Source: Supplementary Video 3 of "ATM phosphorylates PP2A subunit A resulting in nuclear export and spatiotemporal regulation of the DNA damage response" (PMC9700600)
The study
The authors test how the ATM target site serine 401 of PR65 affects the DNA damage response, using wild-type PR65, S401A (cannot be phosphorylated) and S401D (mimics phosphorylation).

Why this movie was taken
It is the S401D member of a set of three (wild type, S401A, S401D). Live HEK293 cells were transfected with PR65-S401D fused to photoactivatable mCherry, which becomes red fluorescent only after 405 nm light. 48 h later a subnuclear region (white square, 4 µm × 4 µm) was hit with a 405 nm laser, which both switches on the reporter and damages DNA. Red is PAmCherry fluorescence, overlaid on a grey image of the cells. Zeiss LSM 710, ×63; cells were followed for up to about 300 s. Frame interval is not given.

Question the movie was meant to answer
After laser activation in the nucleus, where is the red PR65-S401D signal, and does its distribution between nucleus and cytoplasm change with time?

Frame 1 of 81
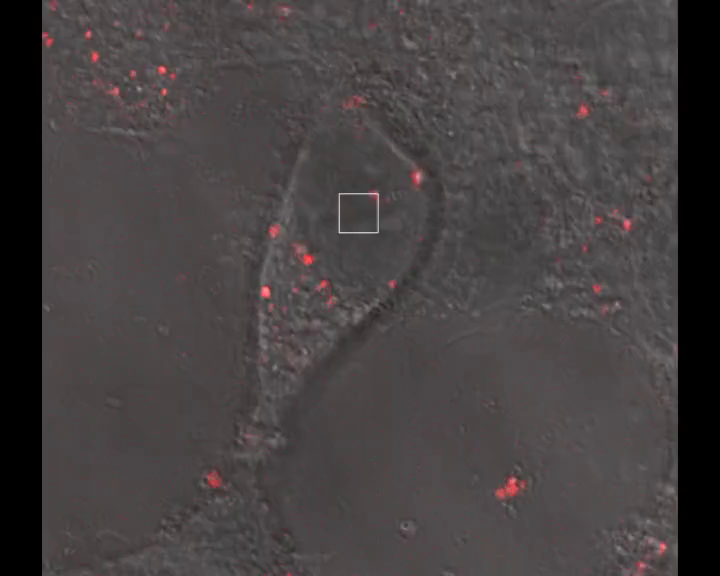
PR65 is the scaffold of PP2A, a HEAT-repeat protein that holds the catalytic subunit and a regulatory subunit together, so where it sits helps decide which phosphoproteins PP2A can reach. After DNA breaks, ATM phosphorylates many nuclear proteins, and PP2A is known to oppose several of these marks. Here serine 401 is replaced by aspartate, so the scaffold imitates the ATM-modified state from the start, without waiting for the kinase. The 405 nm pulse will damage DNA and switch on PAmCherry in the same spot, marking PR65 that was in the nucleus at that moment. The fusion, roughly 90 kDa, should cross nuclear pores slowly unless transported, so signal later appearing in the cytoplasm would suggest export, although the beam also passes through cytoplasm above and below the nucleus.

At present the targeted nucleus, the smooth oval around the square, has no diffuse PAmCherry signal, so the nuclear PR65-S401D pool is not yet detectably activated. The granular cytoplasm crowds mainly to one side and narrows into a process. Bright puncta dot this cytoplasm, neighbouring cells and apparently cell-free areas; they are probably autofluorescent lysosomes or transfection debris rather than activated PR65, and form the baseline.

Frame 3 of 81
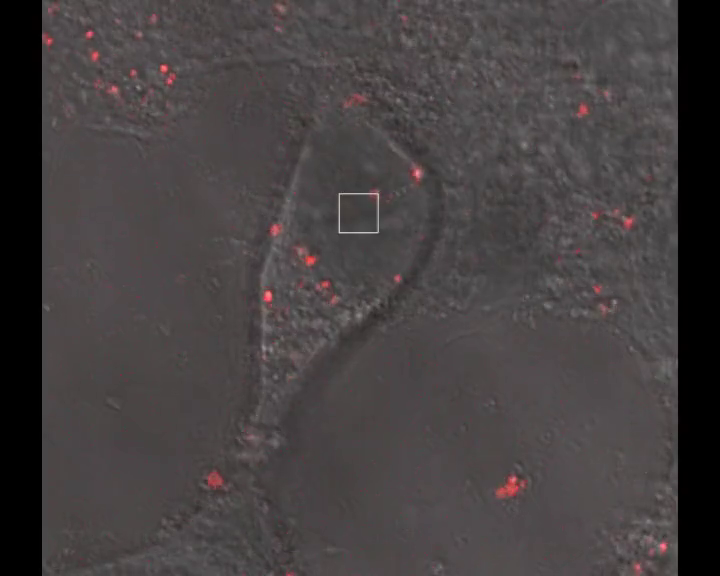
The nuclear PR65-S401D pool is still not visibly activated: the nucleus shows no diffuse PAmCherry signal inside or outside the target square, and the cytoplasm shows no diffuse rise either. Either the 405 nm pulse has not yet been delivered, or it has converted too little fusion protein to detect, so there is nothing yet to say about export or retention.

What does move is part of the cell's pre-existing punctate material. A punctum at the lower nuclear margin shifts by about 0.8 µm and one along the opposite cell edge by about 0.5 µm, in different directions, while the targeted cell keeps its outline. This independent motion suits vesicles, probably endosomes or lysosomes, jostled or carried over short distances in living cytoplasm. The clump in the cell-free area stays put, as expected for debris stuck to the glass. The puncta therefore probably have at least two origins, and their small movements should not be read as PR65 redistribution.

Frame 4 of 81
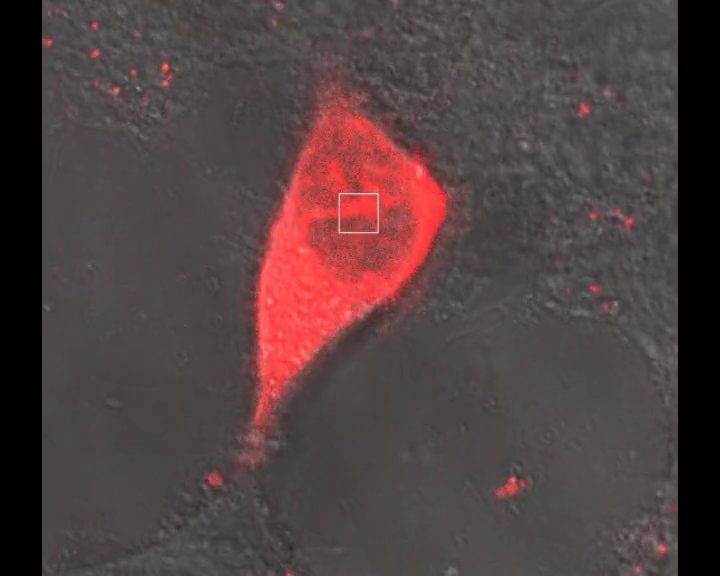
The 405 nm pulse has now evidently been delivered. Between these frames the targeted cell goes from no diffuse PAmCherry to strong signal from its tip to its narrow process, confirming that it expresses PR65-S401D. Activated scaffold already fills the cytoplasm, where the signal looks saturated, while most of the nucleus is dimmer.

Export of the nuclear pool alone is an unlikely source of so much cytoplasmic protein in one interval. More probably the beam also converted fusion in the cytoplasm above and below the nucleus, and diffusion spread it, so early cytoplasmic signal is not proof of export. Pulse duration and frame interval are unknown, so rapid export could still contribute.

Within the nuclear area, brighter bands cross the upper half of the square and extend well beyond it, while its lower half stays dim. This does not resemble recruitment to the damaged square; cytoplasm-filled nuclear folds are a plausible explanation, nucleoli another. Neighbours stay dark, being either unilluminated or untransfected.

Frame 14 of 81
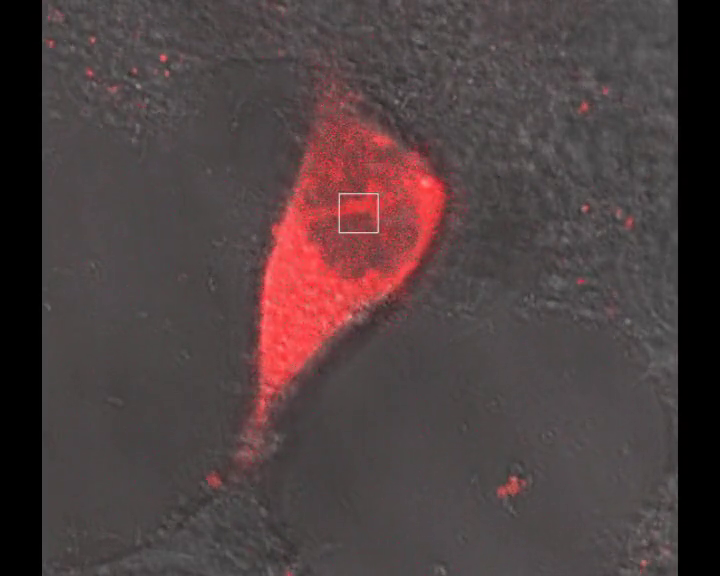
PR65-S401D keeps the overall distribution it had just after activation, cytoplasm above nucleus, while activated scaffold still spreads within the cytoplasm. The narrow process gains signal over the first few frames, by more than half in its outer part, then fades with the rest of the cell. That local rise while most of the cell is steady or fading suggests mobile scaffold diffusing outward, although a small shift of the process cannot be excluded.

The nucleus does not refill: its lower and upper parts both lose about a quarter of their signal. The cytoplasmic rim beside the nucleus and the cytoplasm along the upper cell edge fade too, and puncta in neighbouring cells weaken, so photobleaching is a likelier cause than export alone. The lower cytoplasm looks saturated until late in the interval, so its apparent steadiness could hide either a gain or a similar loss.

The band through the square narrows but persists, and at times runs as a thin line to the cytoplasm at the nuclear margin. That favours a cytoplasm-filled fold or cleft over nucleoli. The dim lower half of the square gains no signal, so there is still no sign of the scaffold gathering at damaged chromatin.

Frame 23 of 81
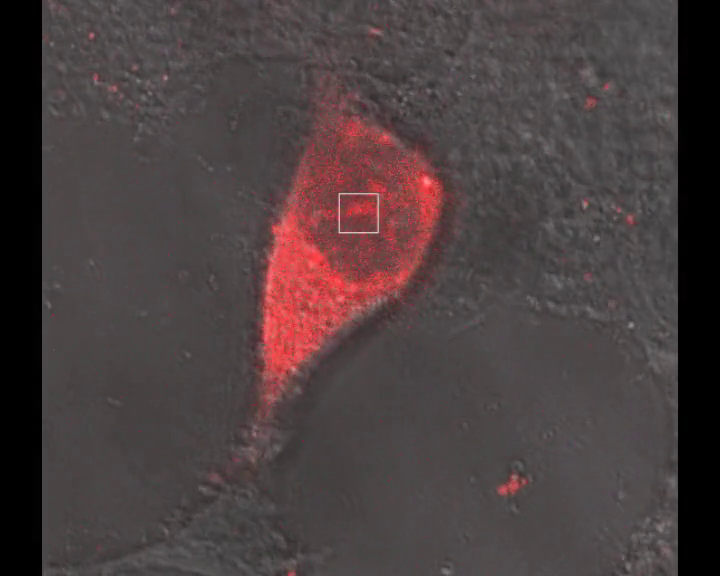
PR65-S401D is now losing visible signal in both compartments, with no sign of building up in the cytoplasm. The lower cytoplasm, saturated before, breaks into grainy signal about a fifth weaker, and the cytoplasmic rim beside the nucleus loses nearly a third; the process dims as well. Net export would move activated scaffold into the cytoplasm, so this shared loss fits bleaching of PAmCherry with repeated scanning better, although bleaching could mask slow export. The debris clump stays bright, which argues against a general drop in excitation; a small focus drift within the cell remains possible.

The upper nucleus loses about a third of its signal and the lower nucleus about a quarter, so the two even out into a dim oval still set off from the cytoplasm. The nuclear envelope therefore still separates two unequal pools. The band in the square looks shorter, but it fades roughly in step with the cytoplasmic rim and nucleus, and its continuation outside the square stays above the nuclear level. The rest of the square gains nothing, so recruitment to damaged chromatin remains unsupported.

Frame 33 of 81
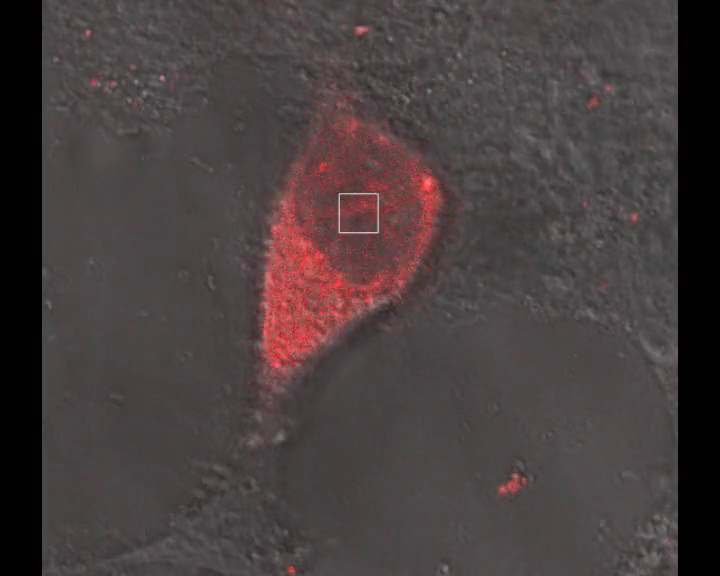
PR65-S401D stays mostly cytoplasmic while activated signal keeps draining from both sides of the nuclear envelope. The cytoplasm beside and below the nucleus loses about a quarter of its signal and becomes grainier, its darker specks probably organelles that exclude the scaffold, and the process almost disappears. The nucleus, now a nearly even oval ringed by brighter cytoplasm, loses proportionally more in its lower part, over a third. The debris clump stays bright, so progressive PAmCherry bleaching remains the simplest main cause. The faster lower-nuclear loss leaves room for slow export or a focus change beneath it.

One narrow strip of cytoplasm does brighten, along the nuclear flank just above the main cytoplasmic mass. The cytoplasm seems to extend up the cell edge there, probably through a small shift of cell shape or focus, since such a local gain need not come from the nucleus.

The band in the square extends past it toward the cytoplasm, then fades as the cytoplasm does. That fits a cytoplasm-filled fold better than scaffold held at damaged chromatin. A small punctum appears over the upper nucleus late in the interval, well outside the square; it is probably a vesicle moving into focus above or below the nucleus, not a repair focus.

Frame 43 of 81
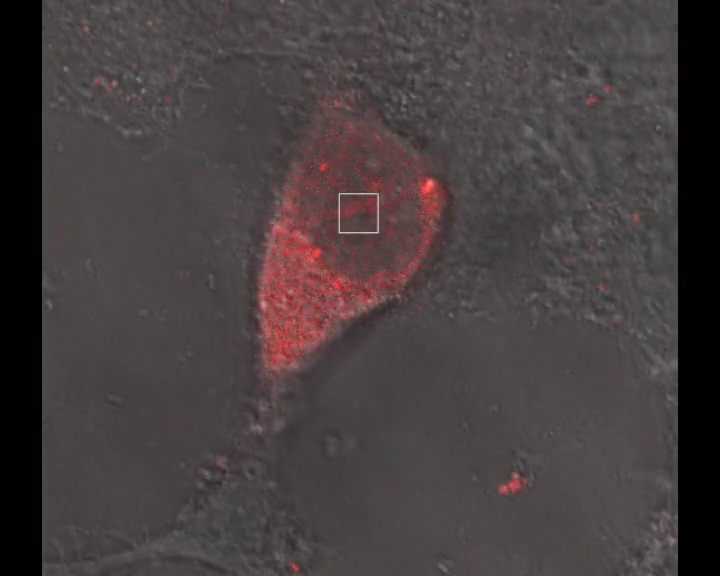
PR65-S401D keeps its cytoplasm-high, nucleus-low distribution as the activated pool fades further on both sides of the nuclear envelope. The nucleus loses about 30% of its signal, the lower cytoplasm about a quarter and the rim beside the nucleus about a fifth, so the nucleus falls slightly faster than the cytoplasm. Continued PAmCherry bleaching explains most of this simply. A slow net export, or focus drift, could account for the small difference, but neither compartment as a whole gains signal.

Puncta at the lower nuclear margin and the opposite cell edge now stand out because they outlast the diffuse scaffold around them. They lie near puncta seen before activation, so they are probably autofluorescent lysosomes rather than new PR65 assemblies. The punctum over the upper nucleus also persists, almost stationary; a vesicle above or below the nucleus remains likely, but its identity is unresolved.

The band in the square briefly sharpens into a line reaching beyond it, then weakens along with the cytoplasm. That still suggests a nuclear fold, with no progressive recruitment to the damaged site.

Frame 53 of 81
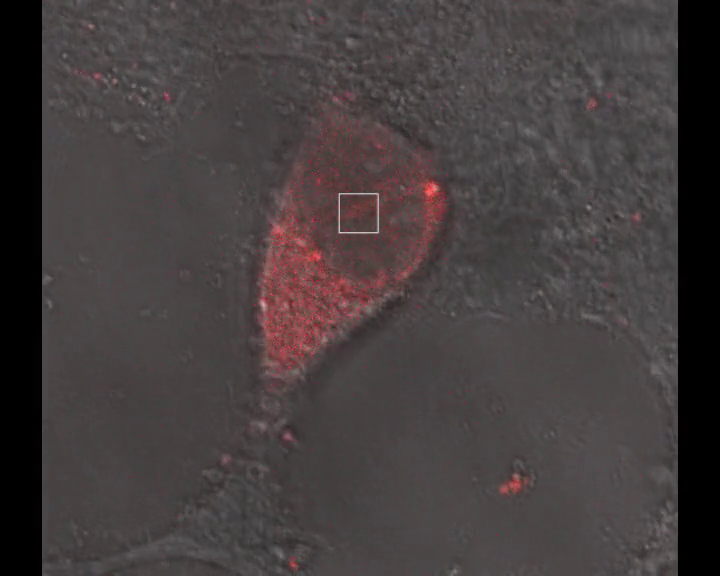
PR65-S401D remains cytoplasm-rich, and its activated pool keeps fading slowly and in proportion. The cytoplasm below the nucleus, the rim beside it and the nucleus each lose roughly a fifth to a third of their signal. The two pools therefore look more alike to the eye, yet the nuclear-to-cytoplasmic ratio hardly changes, as bleaching of both would give. Neither net import nor net export is visible, and the unequal pools on either side of the envelope are maintained.

The band in the square weakens but persists, with no progressive build-up at damaged chromatin. The punctum over the upper nucleus fades to a faint speck, unlike the steady puncta at the nuclear margin and cell edge, so it probably bleaches or leaves focus, and a stable repair focus looks less likely.

A small body in the cell-free space, itself fluorescent in some frames as it tumbles or passes through focus, drifts to the cell's process and stays there as a fluorescent punctum. It is probably debris or an extracellular vesicle, rather than scaffold moving down the process.

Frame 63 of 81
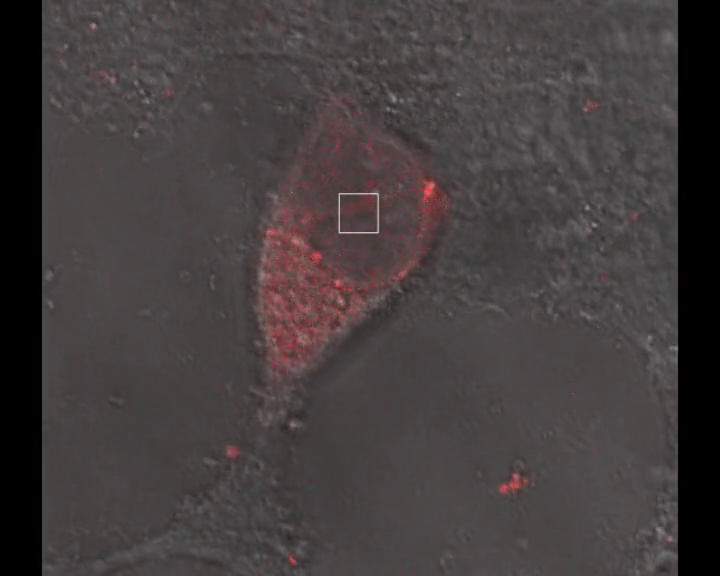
PR65-S401D keeps the same cytoplasm-high, nucleus-low pattern while its activated pool loses about another quarter. The cytoplasm below the nucleus fades until the grain of organelles shows through, the rim beside the nucleus dims but remains a distinct band, and the nucleus falls by a similar fraction. Because both pools decline together, their ratio holds steady; this points to bleaching rather than import, and any slow export would be too small to separate from it.

The band in the square outlasts much of this fading and ends as a thin streak reaching toward the cytoplasm. Its continuity beyond the irradiated area again favours a nuclear fold over binding at damaged chromatin. The punctum over the upper nucleus is seen intermittently and then lost, as expected of a vesicle moving through focus.

The particle beside the process stays attached and fluorescent for most of the interval, then dims at its end while a small body remains there, probably through tumbling or a focus change. Its independent behaviour supports the view that it was not scaffold travelling along the process.

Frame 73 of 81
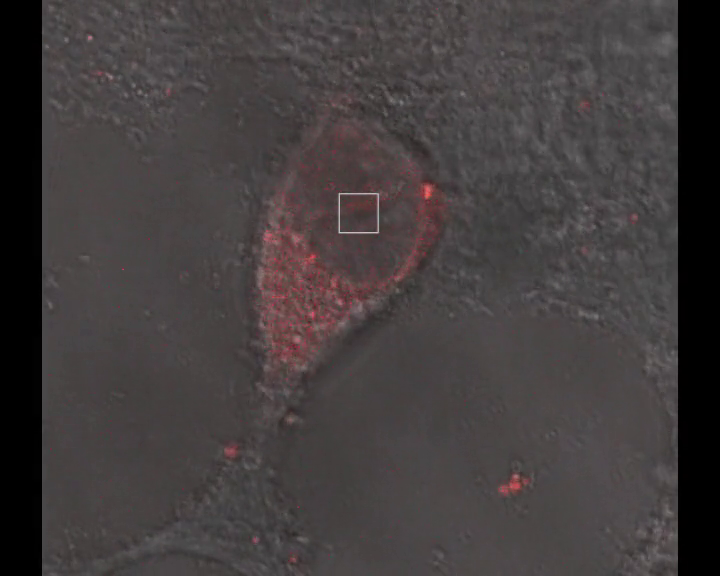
PR65-S401D continues a slow decline with no visible net transfer between compartments. The cytoplasm below the nucleus loses about another fifth of its signal, the nucleus falls by a similar fraction, and the cell tip fades too. Any residual export or import is therefore too small to separate from PAmCherry bleaching. The cytoplasmic rim beside the nucleus changes least and remains a distinct band. The nuclear envelope still divides two unequal pools late in the recording.

The band in the square persists as a faint streak, at times continuing toward the cytoplasm, without sharpening into a focus. This again fits a nuclear fold better than scaffold accumulating at damaged chromatin, although bound protein too sparse to detect cannot be excluded. Puncta at the nuclear margin and cell edge persist with only slight shifts, as expected of tethered or jostling vesicles, probably lysosomes.

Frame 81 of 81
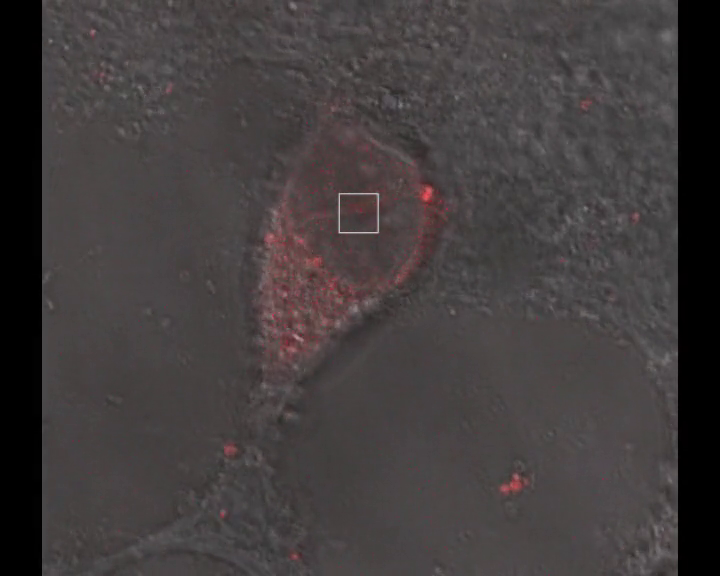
PR65-S401D ends the recording as it began after activation, richer in the cytoplasm than in the nucleus, with only slight further fading. The cytoplasm below the nucleus and the rim beside it still carry the scaffold, while the nucleus stays dim and gains nothing. The band through the square still continues as a faint line toward the cytoplasm, so a fold remains likelier than binding at damaged chromatin.

The phosphomimic was expressed for up to two days before the laser, so this uneven distribution was probably established beforehand, by export, poor import or cytoplasmic anchoring. The two companion movies of the set, whose constructs are inferred from file order, sharpen this. In the probable wild-type cell the nucleus starts brighter and the cytoplasm then gains signal over some 15 frames as the nucleus fades, a visible transfer. In the probable S401A cell the signal stays nuclear and simply fades. Here the cytoplasm is already ahead in the first activated frame, as expected if S401D does not wait for ATM. Yet with one cell per construct, cytoplasmic activation possible and bleaching masking slow exchange, the movie cannot show that the aspartate drives export.

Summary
PR65 scaffolds PP2A, so its location helps determine which phosphoproteins the phosphatase can reach. PR65-S401D imitates the ATM-modified state without waiting for damage. Through frame 3 the cell shows only puncta, probably lysosomes or debris. By frame 4 the 405 nm pulse has converted PAmCherry, and scaffold already fills the cytoplasm from tip to process, while most of the nucleus is dimmer. The beam probably activated cytoplasmic protein above and below the nucleus as well, and diffusion spread it; the process keeps gaining signal until about frame 7.

From frame 14 to 43 nucleus, cytoplasm and process all lose signal, the nucleus proportionally a little faster; from 43 to 73 both pools fade by similar fractions, and more slowly at the end. Shared loss without a compartment-wide gain fits bleaching best. The nuclear envelope separates unequal pools to the end, and the irradiated square never accumulates scaffold progressively. The phosphomimic's cytoplasm-rich distribution was probably established before the laser, by export, poor import or anchoring. The whole recording lasts at most about 300 s; the frame interval is unknown, so frames cannot be converted to seconds.

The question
The movie answers this partly. Where the signal is seems clear: PR65-S401D is cytoplasm-rich at frame 4, and remains so at 14, 33, 63 and 81, with a weaker nuclear pool. Redistribution with time is slight at most. On the displayed scale the lower nucleus falls from nearly half the signal of the cytoplasm below it at frame 18 to about 0.35 at frame 38, then stays near 0.35 to 0.4. Slow export could cause this, but so could focus drift or display scaling. Early cytoplasmic saturation hides the first frames, and rapid export between frames 3 and 4 cannot be excluded.

The companion movies (constructs inferred from file order) give context. In the probable wild-type cell the cytoplasm gains signal over some 15 frames while the nucleus fades; in the probable S401A cell the signal stays nuclear and fades without filling the cytoplasm. S401D starts cytoplasm-rich, consistent with constitutive relocation. One cell per construct cannot prove that the aspartate causes it; bleaching-corrected nuclear-to-cytoplasmic ratios from many cells would be needed.

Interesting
First, a band through the square persists from frame 4 to 81 and at times reaches toward the cytoplasm. Its excess over the nearby nucleus fades roughly in step with the cytoplasmic rim, and its continuation outside the square behaves the same way. It may be a cytoplasm-filled nuclear fold, which would carry cytoplasmic scaffold close to deep chromatin and could contaminate nuclear measurements. Confidence is moderate; a lamin or envelope marker with z-stacks would test it.

Second, the upper nuclear area starts patchy and about a tenth brighter than the lower, reaches parity by about frame 20, and later differs only slightly in either direction. Overlying cytoplasm that bleaches or leaves focus is likelier than a distinct nuclear pool, but confidence is low. Optical sectioning with a nuclear marker and nuclear FRAP would separate them.

Third, the cell's process looks thinner and its granular content shorter by frames 63 to 81. It could be retracting after light stress or from ordinary motility, or it could have left focus. Confidence is low; a membrane marker, z-stacks and controls without 405 nm light or untransfected would help.

